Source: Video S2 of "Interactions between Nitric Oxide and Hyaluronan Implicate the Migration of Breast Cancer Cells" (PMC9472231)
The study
The authors examine how nitric oxide (NO) and the polymer hyaluronan (hyaluronic acid, HA) react with each other, and test NO and HA, alone and together, on the attachment, intracellular NO levels and migration of cultured human triple-negative breast cancer cells.

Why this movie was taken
It is one of a set of wound healing (gap) assays done without a chemoattractant gradient. MDA-MB-231 cells were grown overnight in a 2-well silicone insert; removing the insert left a cell-free gap. Here the serum-free medium contains 300 µM DETA-NO (a slow NO donor) and 500 µg/mL of 1000 kDa HA. Companion movies show DETA-NO only, HA only and no treatment. Single panel, greyscale, from an IncuCyte S3 live-cell imager; no fluorescent marker is described for this assay. One image per hour for 24 h; the clock is printed at lower right. Scale bar 800 µm; field 2.74 x 2.42 mm. The first frame looks blurred.

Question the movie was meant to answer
What happens to the gap and the cells bordering it over 24 h when the NO donor and HA are both present?

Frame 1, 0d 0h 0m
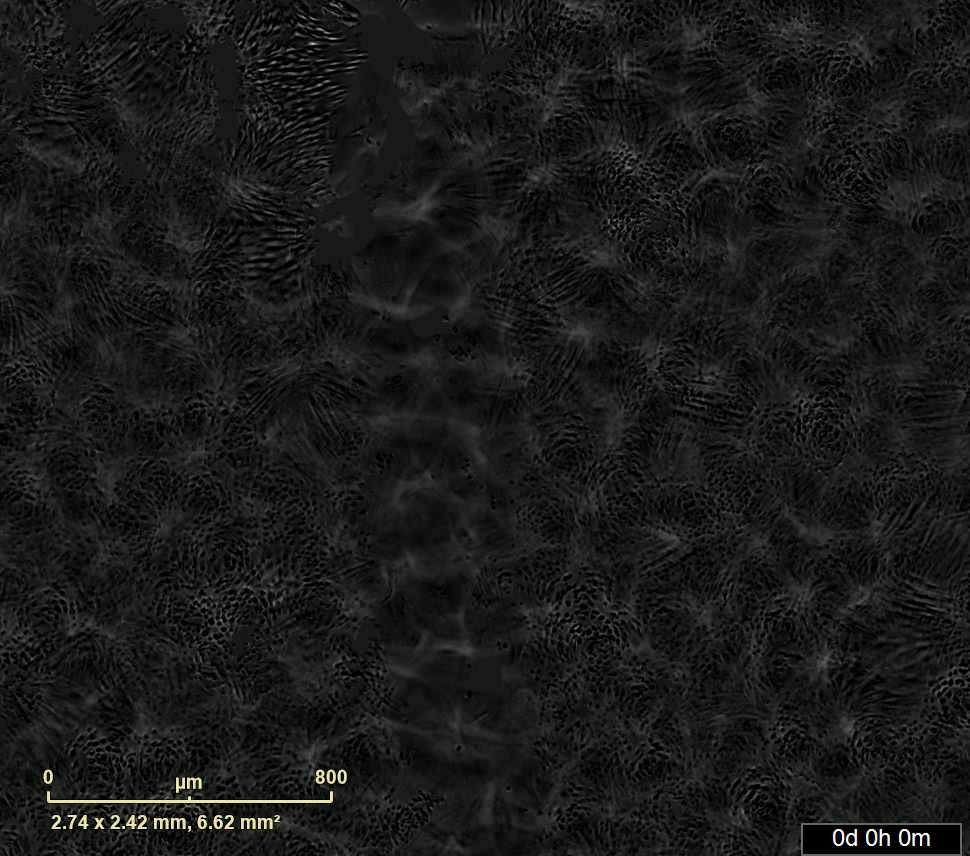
Two sheets of MDA-MB-231 cells face each other across a strip of bare substrate where the insert wall stood, and this free space is the cells' main cue to move. These triple-negative cells are known to be mesenchymal, with little E-cadherin. They usually invade a gap as loosely connected individuals, extending actin-driven protrusions, gripping through integrins and pulling the rear forward. Without serum or a chemoattractant gradient, filling should depend mostly on random motility biased toward open space, with limited help from division.

The treatment acts on that machinery. DETA-NO releases NO over many hours, and NO can promote or suppress migration depending on dose. HA of this size binds CD44, which more than 95% of these cells carry at high level (PMC5029662), and could alter adhesion and signalling; it also thickens the medium. NO-derived oxidants may cleave HA, so the two may not act independently.

At time zero the gap is still open: a smooth strip roughly 400 µm wide separates densely textured cell layers, with a few small dark specks inside that could be stray cells or debris. The layer beside the upper gap seems patchier. Ripples and whorls hide most individual cells and cannot be read as cell alignment. The HA-only well is distorted in the same way at this hour while both wells without HA are sharp, so fresh, unevenly mixed viscous HA is probably bending the light, and the cells' first exposure to it may be uneven. Exact margins, cell shape and viability remain unknown.

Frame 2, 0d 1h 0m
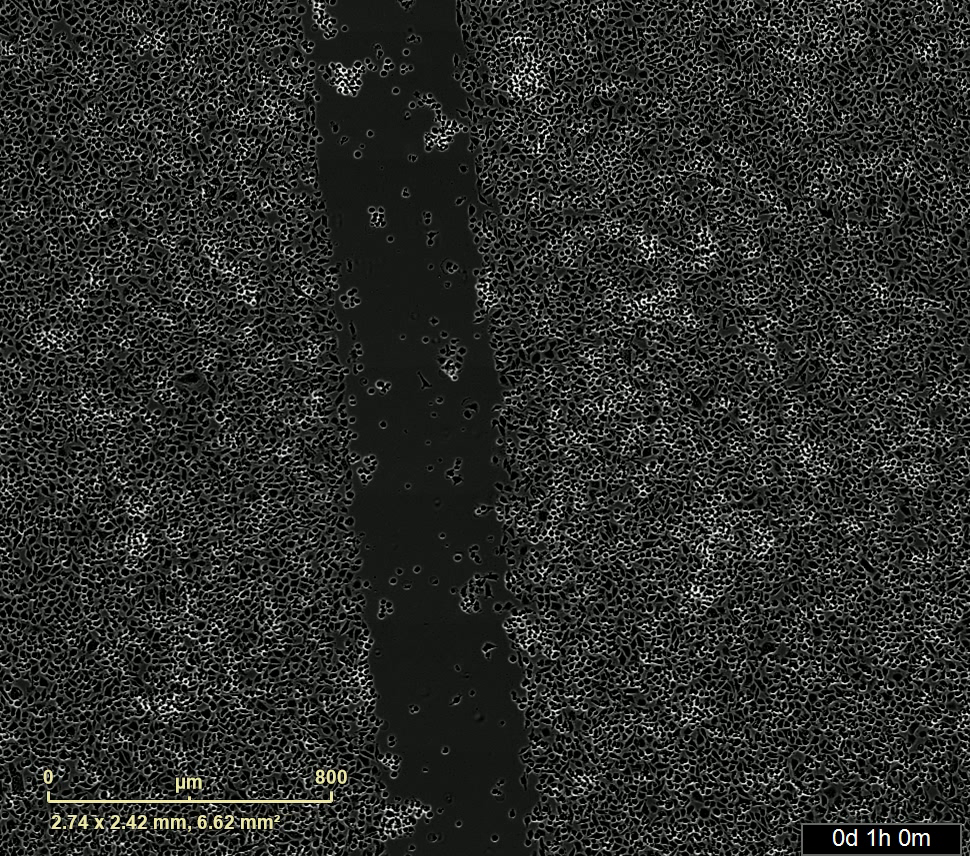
The two sheets have barely begun to invade, and this sharp view is the real baseline for migration. The gap is still about 420 µm wide, close to the earlier estimate, with fairly straight margins. Most border cells are compact or lie along the edge, with few long protrusions into the open space, so they have probably not yet polarised toward it. Because the previous frame was defocused, any movement during this first hour cannot be measured.

Both layers are confluent, so the patchiness noted earlier was an optical effect. The gap is not empty: it holds many single cells and small clumps, probably dislodged with the insert. Most are round, suggesting weak adhesion, but a few have spread into angular or spindle shapes, so some can grip the substrate in NO donor plus HA. Bright clusters on the sheets are probably rounded or piled-up cells. Whether treatment contributes to the rounding cannot be judged without the companion movies. Stray cells that attach could later help fill the gap independently of the advancing edges.

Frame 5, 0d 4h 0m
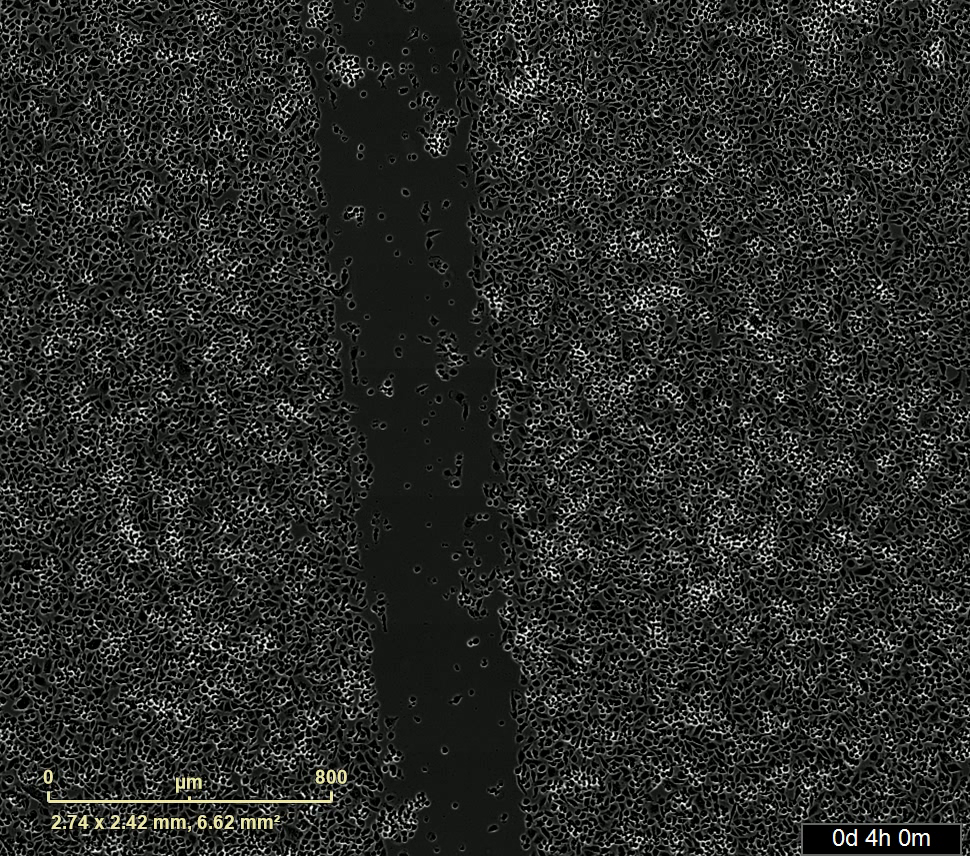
The border cells are still mostly in a preparatory phase: over three hours they reshape much more than they advance. The gap remains roughly 380–410 µm wide, with at most one to two cell widths gained in places, so no sustained invasion has begun. Some edge cells have lengthened into spindles, but many lie along the margin rather than pointing into the open space, suggesting that adhesion and protrusion work while polarity toward the gap is still weak.

Several stray cells have become elongated or angular, strengthening the evidence that cells can grip the substrate in NO donor plus HA. Others remain round, and one mid-gap clump has loosened into smaller groups, through crawling or passive drift.

Within the sheets, cells keep rearranging, and compact bright clusters now contrast more with flatter cells between them. This probably reflects crowding and uneven attachment; serum withdrawal or NO stress could contribute. Whether the slow start is a treatment effect or the usual lag needs the companion movies.

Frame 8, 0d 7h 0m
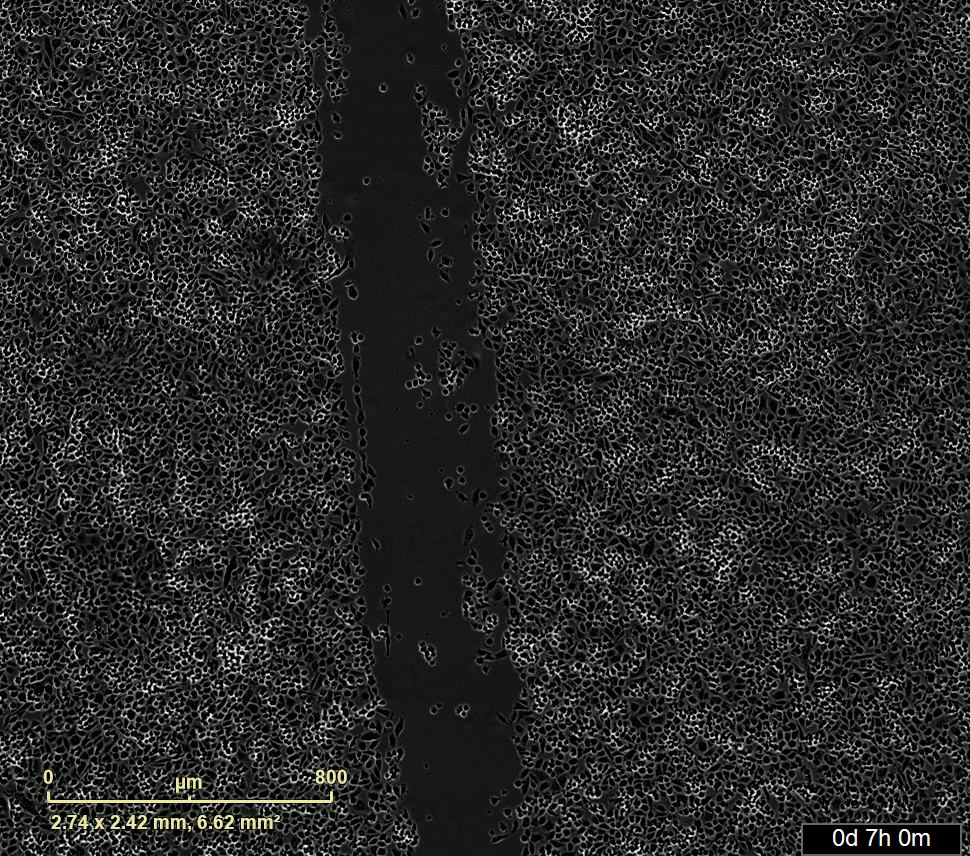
Neither sheet has started sustained invasion after seven hours. The gap is still roughly 380–420 µm wide along most of its length and a little over 300 µm at the lower end, and its margins have moved by little more than a cell width. Low net advance does not mean immobile cells: a few spindles now reach inward from the lower margins. Along one edge, however, a file of elongated cells remains parallel to the boundary, partly separated from its sheet by a thin bare strip. Adhesion and elongation are therefore possible here, but polarity toward open space remains weak.

The sharper change is among loosely held cells, and it looks imposed from outside. Between 6 and 7 h the compact clump near the upper margin disappears, cell cover in the upper gap falls from about 39% to 29%, and almost none of the small specks keep their places, although about four in five do in a typical hour. The whole field jumps by about 30 µm in the same hour, as do the fields of all three companion wells, and the untreated well suddenly gains round strays. Handling of the plate, with fluid flow, probably washed weakly attached cells about; the angular and elongated cells that stayed were gripping well enough to resist it. Bright clusters in one sheet also became less prominent in that hour, perhaps through loss of piled-up cells or a focus change, so their brightness alone cannot establish NO stress or recovery.

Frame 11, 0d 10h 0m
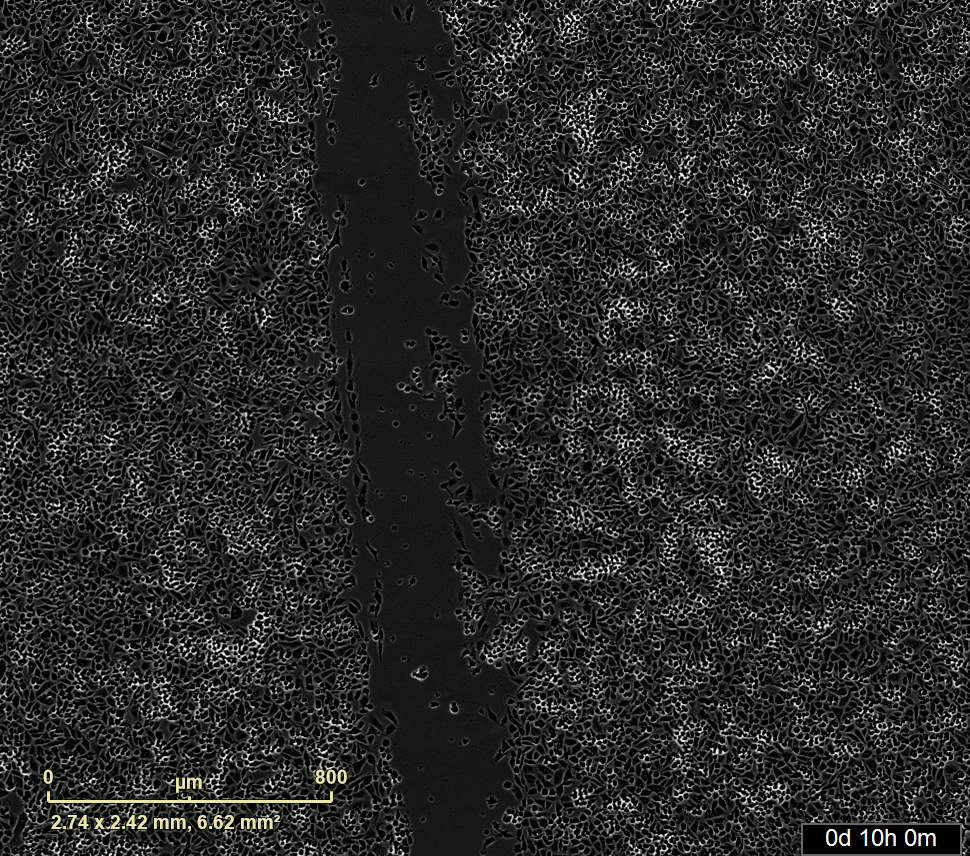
The cells are spreading and elongating, but along most of the gap neither sheet is advancing as a front. Ten hours in, the gap between the sheets is still roughly 370–410 µm wide, narrowing to about 300 µm at the lower end, and the slight shift of both margins in the same direction is field drift, not migration. Along one margin the file of elongated cells still lies parallel to the boundary, so weak polarity toward the gap persists.

The clearest progress is near the opposite margin, where stray cells in the mid-gap group have changed from mostly round to angular or spindle-shaped, and islands lower down send out spindles and partly bridge to their sheet; cells now cover about 55% of the quarter of the gap on that side, up from 48% at 7 h. Integrin-based adhesion and actin protrusion therefore work with NO donor and HA present. More small round specks now dot the gap; they could be shed cells or fragments, but death cannot be confirmed.

Within the sheets, compact bright patches sharpen between streams of slender cells, so their dimming at 7 h was temporary. Crowded cells are probably bunching as neighbours slide past. The untreated sheets become just as patchy by this hour, so NO stress is not needed to explain it.

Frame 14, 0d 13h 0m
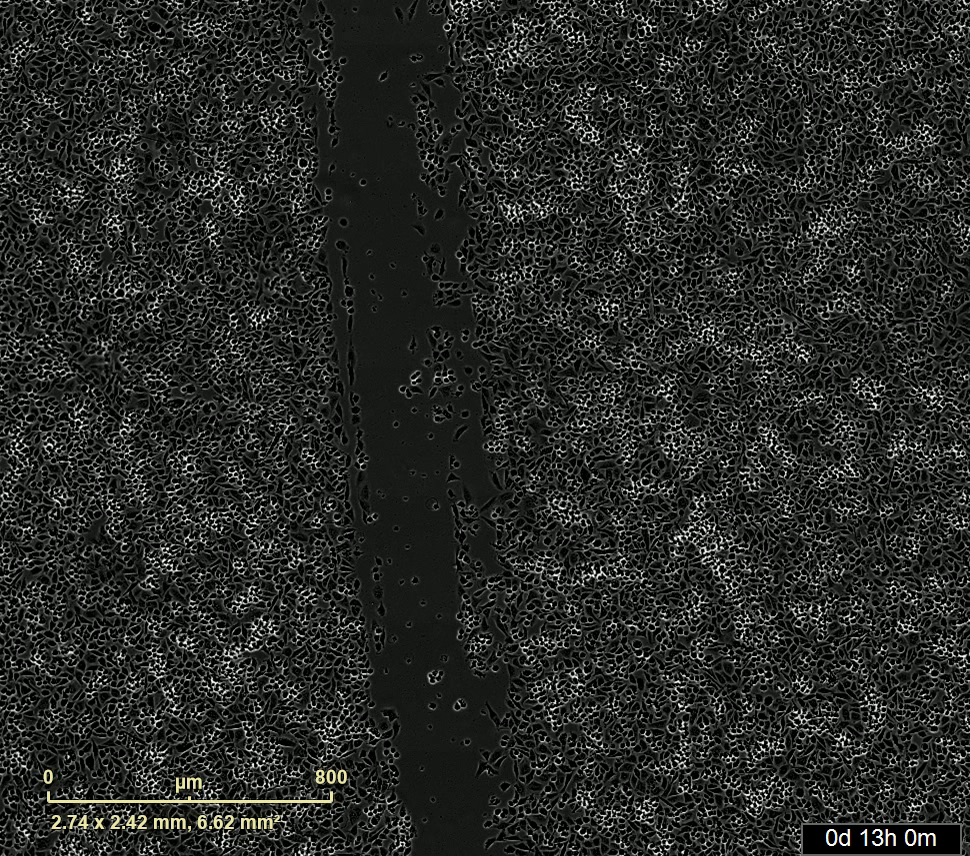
The border cells remain motile but still do not commit to the open space along most of the gap, so after 13 h the two sheets at mid-height remain about 390 µm apart. The exception is the lower end, where individual angular cells and spindles leave the margin opposite the file and the cell-free width falls from about 280 to 220 µm in three hours.

The file of cells beside the other margin has joined into a longer, thinner head-to-tail chain, still parallel to the edge. Across the gap, other cells also line up along a nearly straight boundary. This raises the possibility of contact guidance by a trace left by the insert, alongside weak polarity toward the gap.

The mid-gap group has partly reversed: several cells that were angular or spindle-shaped at 10 h are now compact and rounded, so their spreading was not stable. Weakened adhesion, contraction or NO stress could explain this; division is possible but unseen. Most small specks have not moved, so they are probably stuck fragments or inactive cells. Within the sheets, bright patches keep rearranging without a clear trend.

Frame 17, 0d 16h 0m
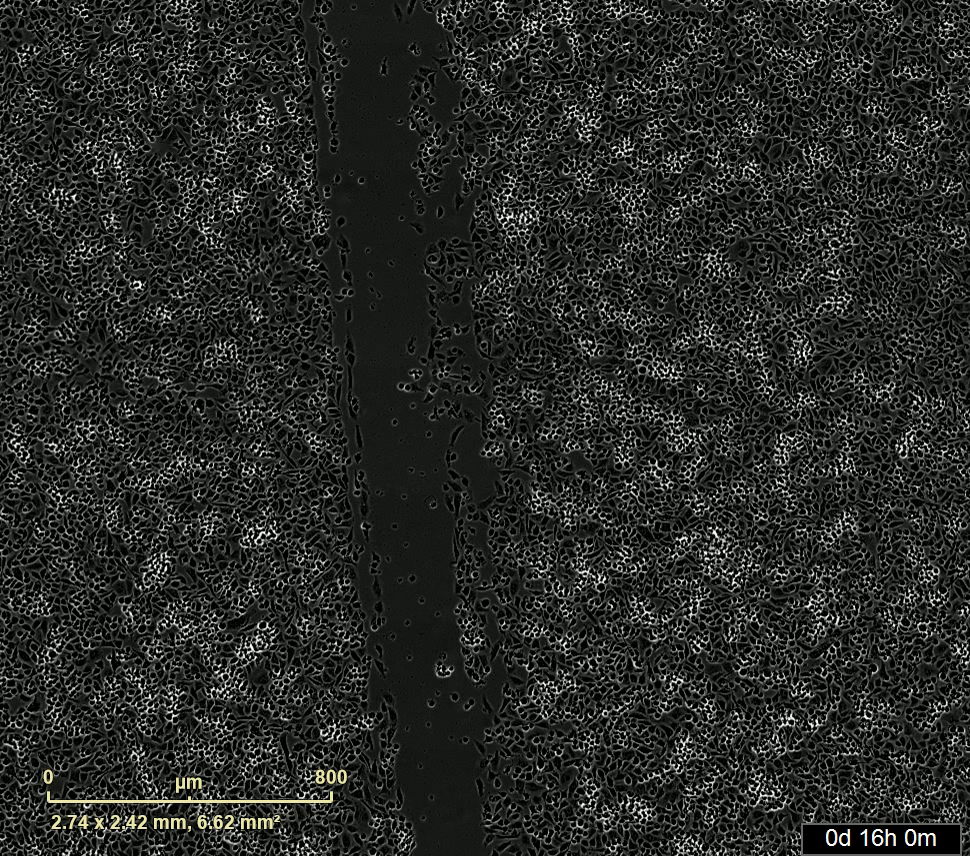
Along most of the gap the border cells are filling in behind fixed lines instead of crossing. Beside one margin the head-to-tail chain has broken into shorter files, while more such files now border a thin bare strip near the top and lower end. Across the gap, the islands, especially just above mid-height, have gained cells and links to their sheet, through arrivals, spreading or division, yet their inner border stays straight and parallel to the files. At the lower end the sheet itself takes part: its border on the island side moves in by about 40 µm in three hours and draws level with the islands. The corridor between stays about 230 µm wide along much of its length. This strengthens the case for an insert-related imprint that guides or blocks cells, a possible confounder for any NO and HA effect, although weak polarity remains possible.

In the mid-gap group, several compact, rounded cells have become flatter or merged with the island, so at least some of the rounding at 13 h was reversible. Specks in the corridor remain fixed. Within the sheets, one large crowded patch persists but changes shape, consistent with local shuffling without net advance.

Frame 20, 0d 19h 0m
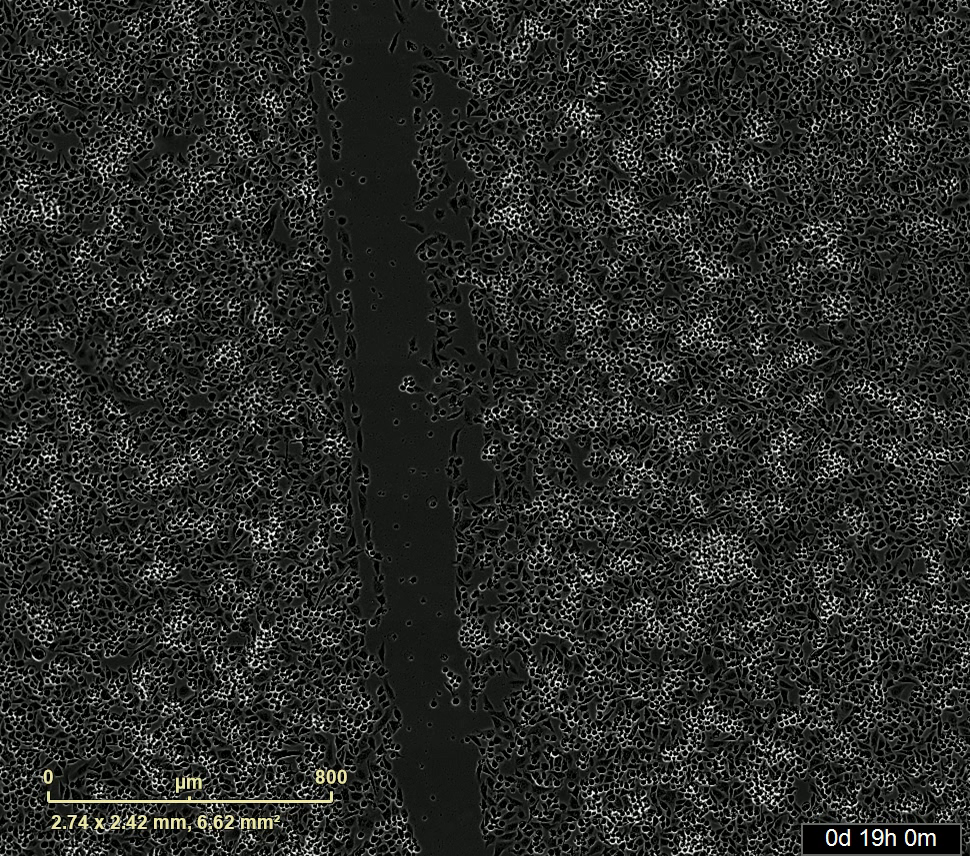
The sheets are now opening from within while the gap stays open: cells pull together into tight groups and leave small bare areas behind. In the sheet behind the lined-up files, two openings near the upper part widen hour by hour, and others appear elsewhere. Across the gap, one hole grows steadily, while the large crowded patch becomes more compact. Cells pulling on one another and bunching, cell detachment, or both could produce this; growing NO stress or serum withdrawal might weaken adhesion, but neither is shown.

The border cells gain no ground. The corridor remains about 230 µm wide, with the files and straight inner borders still facing each other. The filling described at 16 h was only partly stable: the upper island has narrowed and the lowest has shortened, leaving bare substrate beside their sheet, although new links form elsewhere. A mid-gap clump has tightened while a lower one has loosened, so the cells remain motile, but their movement shuffles them locally instead of closing the gap.

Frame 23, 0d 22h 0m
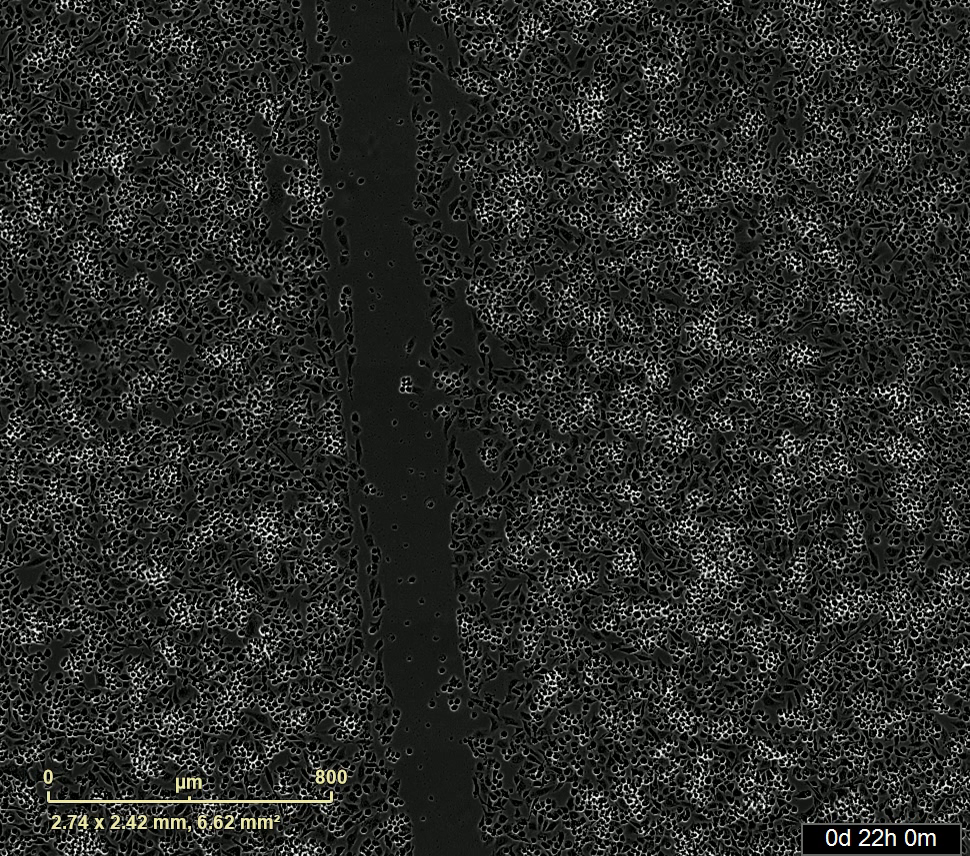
The cells keep gathering and dispersing within the sheets, but this motility still does not carry either border into the gap. The large crowded patch, compact at 19 h, loosens into smaller clusters mixed with slender cells by 22 h, and the hole that had been growing in the same sheet fills in. Behind the lined-up files, one of the two upper openings is partly reoccupied by arriving cells while the other persists. A newer opening close to the border grows fastest, to about 200 µm long and 90 µm wide, and others appear, so bare area in that sheet still rises from about 1.5% to 2.6%. Individual openings therefore come and go while the sheet as a whole loosens. The new opening is not all bare: a faint granular patch inside it is probably one very thinly spread cell. Reoccupation favours shifting traction and crowding over simple detachment, though some loss remains possible.

Across the gap, the upper island becomes fuller and more continuous, but gains cells or spread area behind the same straight border. Near mid-height, other cells round into a small clump, and bare substrate remains behind them. The corridor is still about 230 µm wide, nearer 190 µm at the lower end, and most specks inside stay put. Motile cells halting at that line again suggests an insert imprint or weak outward polarity, rather than general paralysis from NO and HA.

